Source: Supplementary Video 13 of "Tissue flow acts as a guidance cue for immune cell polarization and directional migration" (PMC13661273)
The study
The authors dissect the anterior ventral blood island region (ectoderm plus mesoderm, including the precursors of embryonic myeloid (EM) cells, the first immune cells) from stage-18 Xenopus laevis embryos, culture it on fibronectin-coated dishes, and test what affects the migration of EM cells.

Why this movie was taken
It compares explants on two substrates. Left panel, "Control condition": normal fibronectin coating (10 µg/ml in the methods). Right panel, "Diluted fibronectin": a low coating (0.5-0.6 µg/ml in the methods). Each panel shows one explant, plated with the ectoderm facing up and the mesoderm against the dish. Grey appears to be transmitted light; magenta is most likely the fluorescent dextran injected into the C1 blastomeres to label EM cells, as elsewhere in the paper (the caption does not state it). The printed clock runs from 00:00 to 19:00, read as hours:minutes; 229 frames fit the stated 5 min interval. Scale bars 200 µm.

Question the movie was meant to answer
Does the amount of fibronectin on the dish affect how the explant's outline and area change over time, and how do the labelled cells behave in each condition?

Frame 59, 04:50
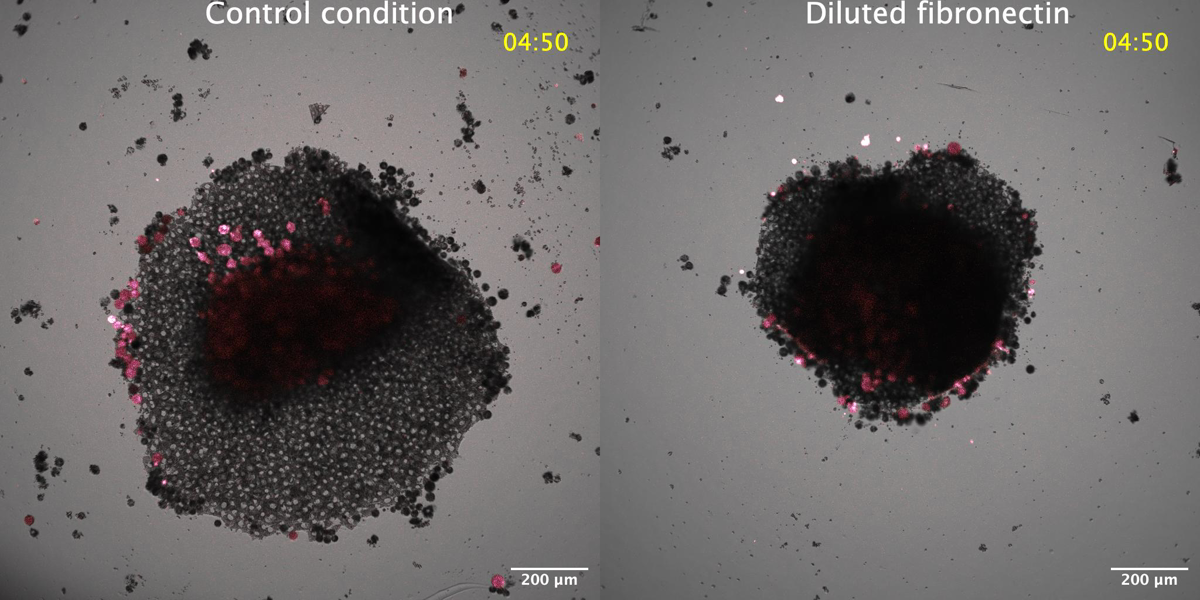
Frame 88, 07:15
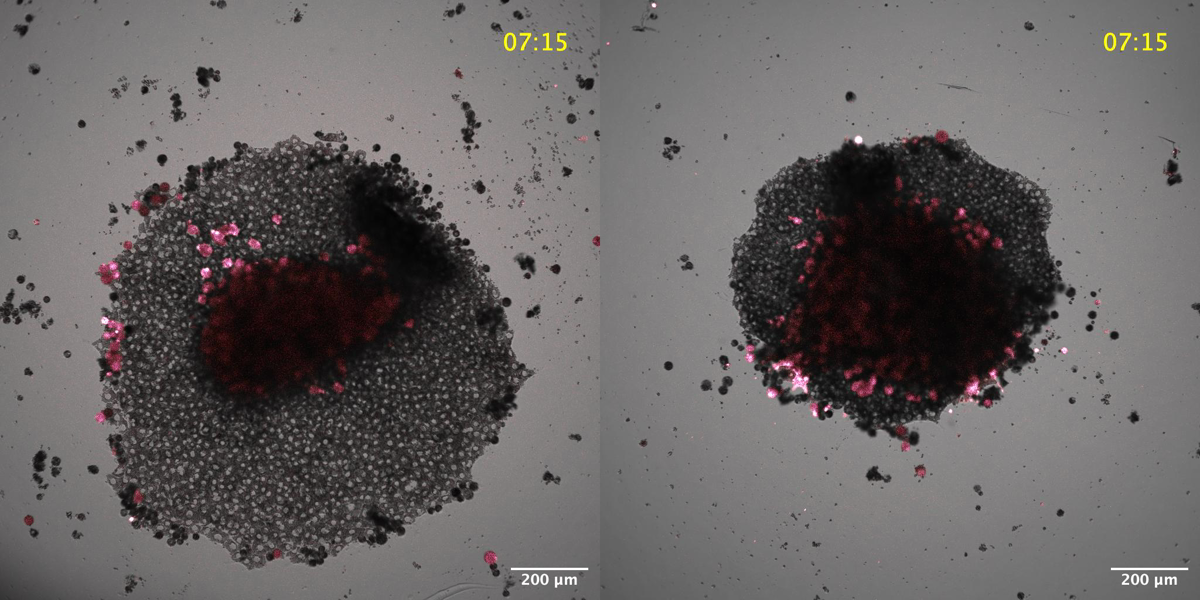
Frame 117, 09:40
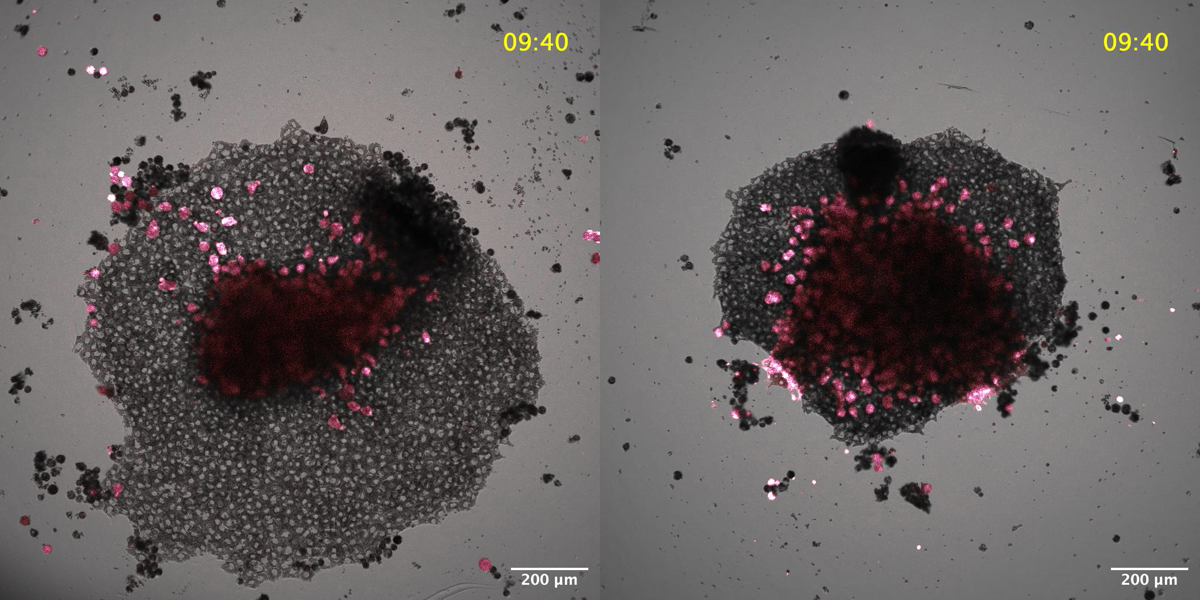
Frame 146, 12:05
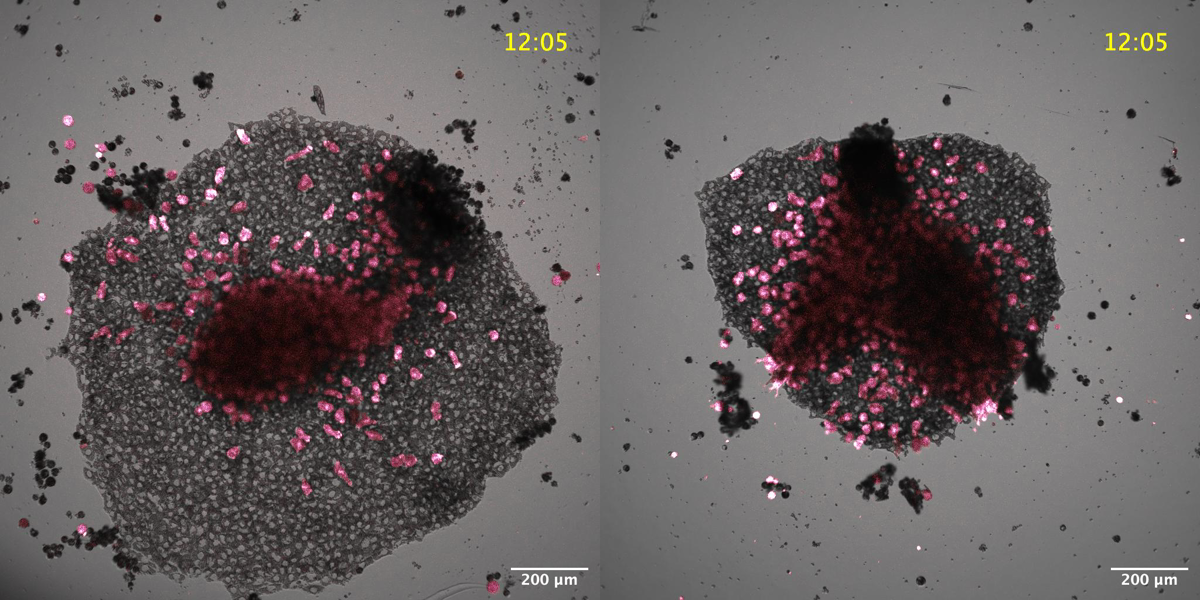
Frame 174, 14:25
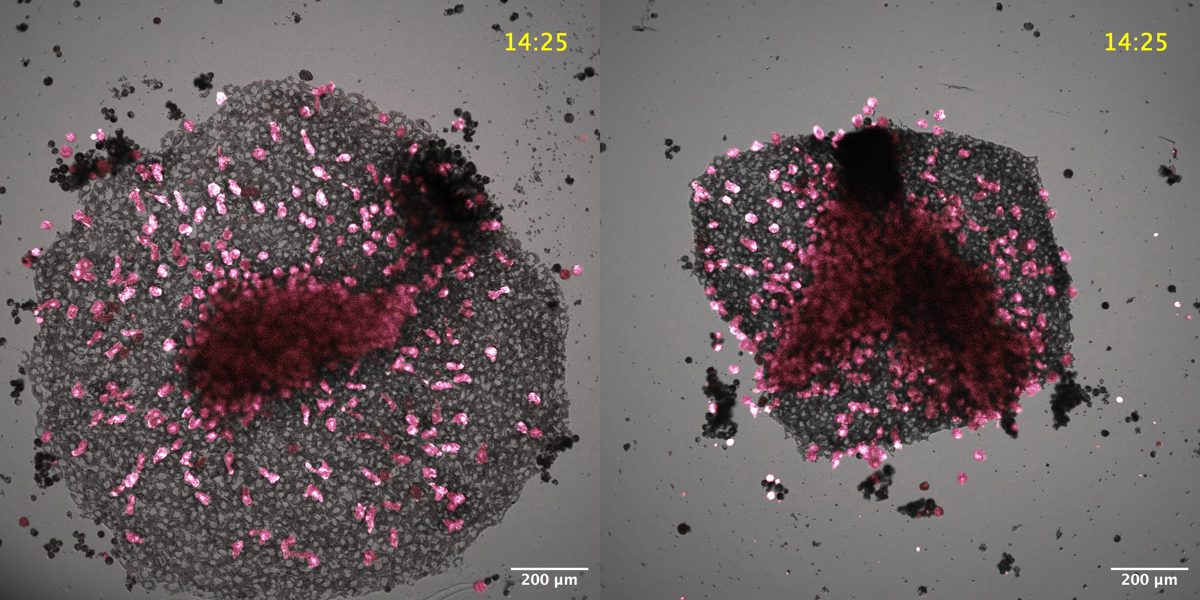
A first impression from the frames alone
Labelled cells begin separating from the core at nearly the same clock time on both substrates. Labelled cells separate from the core at about 08:00-09:40 on both substrates, although the control sheet is far larger and started flattening hours earlier. If onset followed spreading, exposed area or ligand density, the thicker, delayed explant should lag clearly. An intrinsic, stage-linked gain of motility is a plausible reading. Opacity hides earlier movement, and there is only one explant per condition.

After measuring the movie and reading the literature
Matched immune-cell exit timing fails to repeat
In one pair of frog explants the main exit of labelled immune cells began at about the same time on both coatings, but the only other pair we could test shows a clear lag on the thin coating, and the authors already report that exit time depends on embryo age.

Embryonic myeloid cells sit in a dark mesodermal core and later move out under a spreading ectodermal sheet. The first reader saw them leave at nearly the same time on normal and diluted fibronectin and proposed an intrinsic, stage-linked gain of motility.

The decisive count is 1 of 2. Video 13 shows similar timing; Video 20, the only other usable normal/diluted pair, does not. There, 20 labelled cells are off the core at 1.5 h on normal and about 8 h on diluted fibronectin, and each panel reaches 10% of its own maximum at 3.0 and 7.5 h (visible). A FAK morphant also trails its control, 10.0 against 5.8 h, though it is opaque. The reader named shifted replicates as a refutation. These explants differ in thickness and brightness, so coating is not proved to set onset.

Within Video 13 the observation is half right. The main wave begins at 8.75-9.25 h (control) and 6.0-8.25 h (diluted) by broken-stick fit, but the diluted panel reaches 20 cells at the same time or up to about an hour or two later. Separation itself starts earlier in the control: 12-17 cells are off the core by 4.7-4.8 h. Shared flicker supports a common clock. The diluted sheet is unreadable until about 5 h.

Labelled cells also move faster relative to the sheet later on: control 13.5 um/h at 3-4.5 h and 29.5 at 10.5-12 h, diluted 14.3 at 7.5-9 h and 25.0 at 10.5-12 h. The control then falls to 18.7, and only about 4 of 7 explants across movies show a rise. This does not establish a lasting or general gain of motility.

Age does matter. In Video 1 the stage 14-15 explant spreads to 1.43 mm2 by 10 h with 7 cells out, reaching 20 at 12.5 h; stage 19 and 21 explants reach 20 at 4.2 h. Large sheet area is thus not sufficient. But stages 19 and 21 do not differ, and nominal stage-18 controls vary from 1.5 to 9 h, so a strict clock is not shown. The authors already report a 6-8 h later emergence from stage 14-15.

Seen: age-dependent exit in one three-explant series, and matching exit in one of two coating pairs. Untested: mechanism, intrinsic cause, and movement inside opaque tissue. Figures could not be opened and the Reporting Summary was not; no onset-by-coating comparison was found in the passages read. Nearest outside papers place colonisation at stages 19-20 and describe a stage-linked switch in germ cells. What remains beyond the source is unreplicated.

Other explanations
Not mutually exclusive with each other.
1. Onset is governed by age alone, whatever the coating: about 12%. For: Video 13, Video 1. Against: Video 20, Video 16, and equal stage 19 and 21 times.
2. Onset is governed mainly by spreading/adhesion, Video 13 being a coincidence: about 15%. For: lags in Videos 16 and 20. Against: the stage 14-15 explant spreads without releasing cells until about 12 h; Video 13 control has a clear sheet from about 3 h with no main wave until 8-9 h.
3. Apparent onset is set mainly by when tissue becomes readable: about 13% as the main cause, more as a contribution. For: diluted sheet opaque to about 5 h and onset moving 6.0-8.25 h with the core threshold; Video 20 diluted panel is dark and small early. Against: cells visibly spread away from the core in the clear control sheet.
4. Passive carriage: fits many early control cells (cell 33-35, sheet 27-31 um/h at hours 3-4; a check, rim cells included), not the later sheet-relative speeds.
5. Clock or splicing artefact: under 5%.

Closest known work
Nearest: PMC13661273 (source; opened, passages): same explants, age-dependent emergence reported. Left as new: only the comparison of onset between coatings, which is 1 of 2 pairs and so not a finding. PMC13607135 (opened, passages): primitive myeloid colonisation of Xenopus starts at stages 19-20; intact embryos, no coatings. PMC3863412 (opened, passages): Xenopus germ cells go from pre-migratory to migratory with stage, adhering less to fibronectin; already able to migrate at neurula stage but more avidly at tailbud; other cell type. PMC12269089, PMC3157588, PMC4685038: search openings only, not opened.

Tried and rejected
Onset of separation at 08:00 in the control: rejected. All labelled peaks as a count: rejected, rim debris dominates early. Tracking without a rim filter: replaced by a check. First sheet-motion script failed. Sheet-relative speed as a general marker of onset: not upheld, a rise in about 4 of 7 explants. Early control cells as individually followed passive riders: not shown; identities were judged by eye and early samples are 5-24 segments. Video 20 counts include some rim cells (10 at time zero, normal panel) and drawn trajectories may add peaks; the two panels' common clock was not tested there. Videos 14 and 17: not usable for this question.

